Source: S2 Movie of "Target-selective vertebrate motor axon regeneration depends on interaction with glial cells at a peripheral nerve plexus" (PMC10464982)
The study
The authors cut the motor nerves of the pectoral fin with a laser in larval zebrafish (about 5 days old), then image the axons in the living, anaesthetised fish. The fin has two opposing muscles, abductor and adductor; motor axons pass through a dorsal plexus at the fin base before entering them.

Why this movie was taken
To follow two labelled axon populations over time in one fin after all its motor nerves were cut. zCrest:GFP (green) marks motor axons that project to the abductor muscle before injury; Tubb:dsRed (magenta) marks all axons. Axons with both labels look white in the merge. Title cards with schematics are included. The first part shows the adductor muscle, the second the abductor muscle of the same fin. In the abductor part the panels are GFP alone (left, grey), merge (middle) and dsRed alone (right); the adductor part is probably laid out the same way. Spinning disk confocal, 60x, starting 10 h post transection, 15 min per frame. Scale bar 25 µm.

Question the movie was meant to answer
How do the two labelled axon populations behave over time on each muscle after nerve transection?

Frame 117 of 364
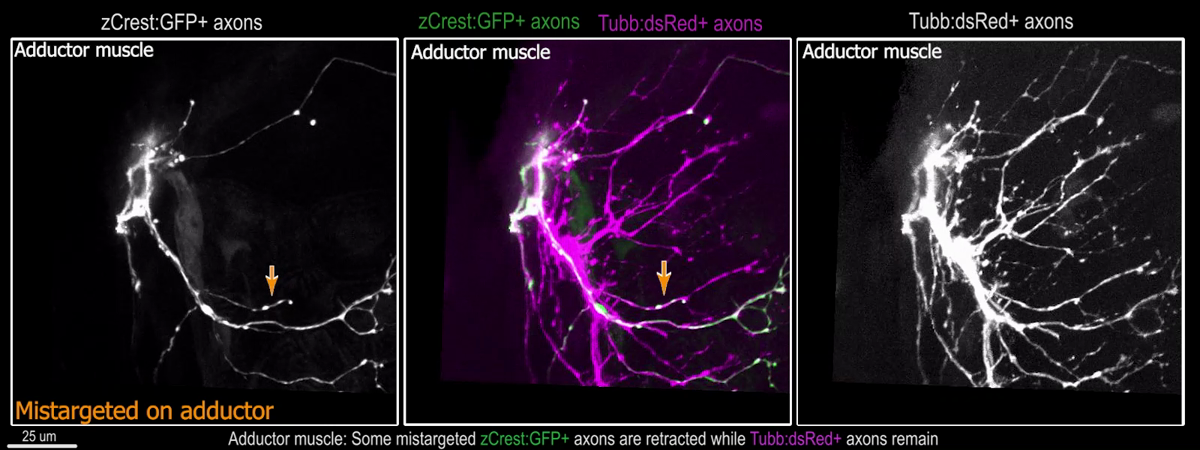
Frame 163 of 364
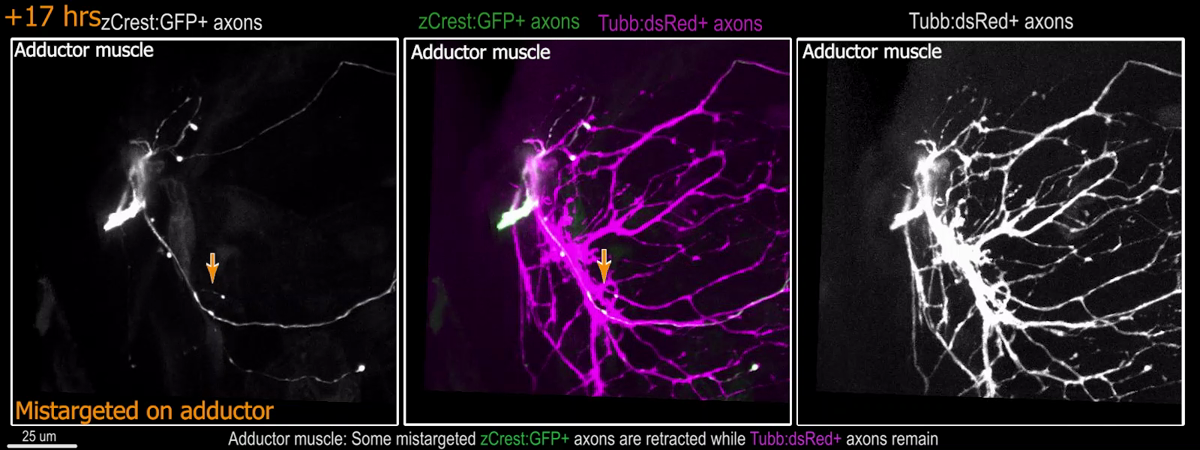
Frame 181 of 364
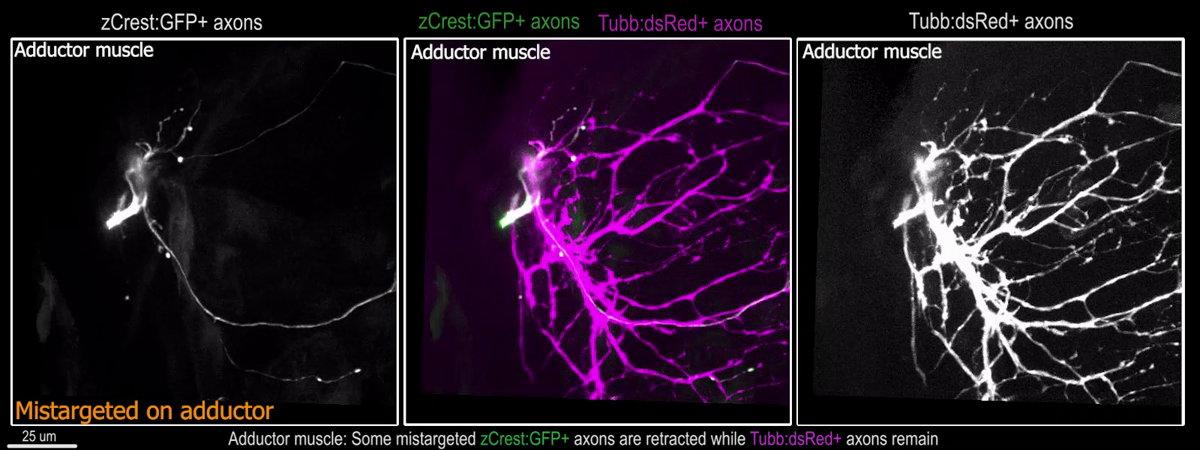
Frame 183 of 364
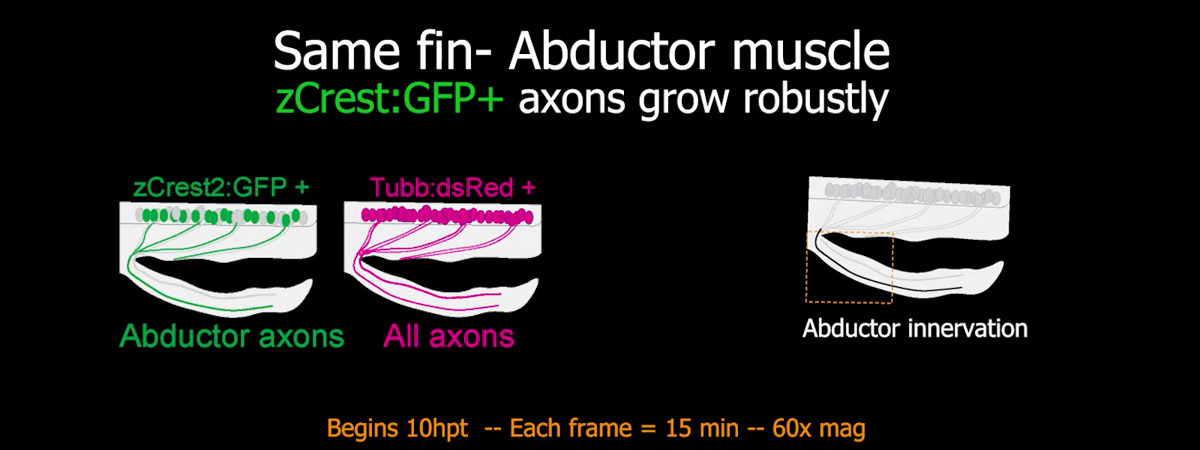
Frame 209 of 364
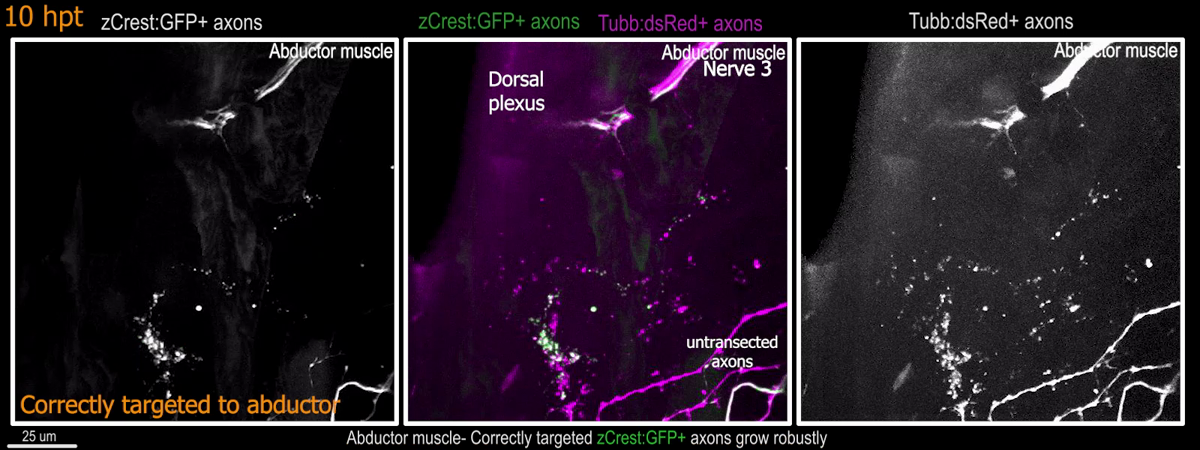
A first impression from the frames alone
Former abductor axons first grow farther on the wrong muscle than on their own. Seen: the two recordings start at the same hour and advance about two file frames per 15 min step. At about 9.5 h, GFP-positive axons on the adductor already cross most of the imaged muscle (frame 104). At about the same hour the correctly targeted GFP-positive branches on the abductor reach only about 50 µm (frame 287). The order later reverses: the abductor arbor fills the field while adductor GFP branches thin or withdraw. Inference: the wrong muscle does not slow or repel growing tips at first, so selection acts mainly on maintenance, after a delay of several hours. Possible causes are a straighter path into the adductor, a stabilisation check that comes only after arrival, or faster growth of sparse unbranched axons than of branching ones.

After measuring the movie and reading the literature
Wrong-muscle axons' early lead depends on route
In one fish fin, regrowing nerve fibres crossed the wrong muscle about 3.5 h before their siblings crossed the right one, but measured along the route the right-muscle fibres were ahead at first, and the wrong muscle's own fibres crossed at nearly the same time, so the lead need not reflect a nerve-muscle mismatch.

Limits first: this is one fin in 2D, the abductor trunk leaves the imaged data from about 7 h, and the tests that could fix a cause (3D paths, single-axon speeds, several fins) cannot be run on these files.

After all fin motor nerves are cut, some former abductor axons regrow onto the adductor. The first reader saw these strays cross their muscle before their correctly sorted siblings crossed theirs, and inferred that selection acts late, on maintenance.

The clocks match: the two halves are projections of one recording. The distal lead is real. At 9.5 h the stray front is about 41 µm farther across, and the abductor front needs about 3.5 h more.

Along the route the order differs. Both branches leave one fork at about 3 h, but the abductor branch swings sideways first. Its path is longer at 3 of 3 times from 5 to 7 h (41, 56, 74 µm against 29, 41, 57). Methods disagree at 8 h, and the visible adductor path is longer from 8.5 h. The reader's own refutation test is met early and is censored later.

Native dsRed-only adductor axons give a control. In mid-fin they are ahead of the strays at 7, 8 and 8.5 h, 4 µm behind at 9 h and level at 9.5 h. So in this fin the lead need not reflect a mismatch of axon and target. Two things count against that reading: the stray front has the steeper slope (18.8 against 14.7 µm/h), and a dorsal stray branch, outside the measured region, seems by eye to lead native axons. Fronts on the abductor advance at 12.3 µm/h.

In the S4 control fin the adductor tip also reaches farther distally, at 2 of 2 comparable times, while the path from the plexus is longer on the abductor at 2 of 4 times and on the adductor at 2 of 4. Fig 3E is compatible by eye. Fig 1E, another fin, shows the abductor ahead.

The reversal is confirmed: abductor label grows while the stray arbor shrinks. The paper already reports growth on both muscles, robust early growth of strays and retraction from 19 ± 2.6 hpt. What is left is a reach comparison that route and field limits confound.

Verdict: a real projected difference, most likely (about 60%) explained by route, cut-off and muscle-wide timing; its cause is untested.

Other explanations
Probabilities are for contributing causes and may overlap.
1) Sparse, little-branched axons extend faster than a branching bundle (15-20%). For: adductor GFP fibres are few and long. Against: the branching native adductor arbor crosses at nearly the same time. Single-axon speeds untested.
2) The adductor, or its route, supports faster growth of any axon (25%). For: dsRed-only 14.7 and GFP 18.8 µm/h, against 12-13 on the abductor (1 fin). Against: Fig 1E, 1 fin at 1 dpt, shows abductor axons from the dorsal plexus farther out by eye; the paper counts more Schwann cells on the abductor (7.3 vs 2.6), which does not favour a simple Schwann-supply account.
3) Mismatched axons are specifically faster (10%). For: steeper GFP slope, 4 µm lead at 9 h, dorsal GFP branch apparently ahead. Against: mid-fin GFP behind native axons at 7, 8 and 8.5 h; red front nears the field edge by 10 h, which flattens its slope.
4) Display scaling or clock artefact (under 5%). Clocks match; the abductor is more saturated, which would favour seeing abductor tips.
5) Spared nerve-4 axons on the abductor slow regrowth: untestable here.

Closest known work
PMC10464982 (opened; nearest): same movie and same conclusion of robust early growth followed by selective retraction. Left over: only the side-by-side distal reach and path measurement, from 1 fin with partial repeat in a second. PMC6586344 (opened, selected passages): regenerating larval zebrafish optic axons also grow onto the wrong, ipsilateral tectum; same idea that wrong territory permits regrowth, different system, no speed comparison in passages read. Rat femoral nerve collateral pruning is cited by the source paper as ref 34 (known only through a check, not opened). PMC7563640 (Schwann cells and selectivity) not opened. Other title and abstract searches found no matched-hour comparison.

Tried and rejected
Threshold segmentation of adductor GFP above 90 broke up dim axons. Automatic path maxima at 4-5 h ran back towards the plexus or nerve, and some abductor maxima at 6-6.5 h took in debris, so endpoints were set by hand; hand endpoints are a source of bias. Adductor dsRed paths before about 6 h were debris. Red-only fronts on the abductor were too erratic to use, so the native control exists for the adductor only. S4 was left in px because the enlarged panel has no clear bar. Unequal clocks were tested and rejected.

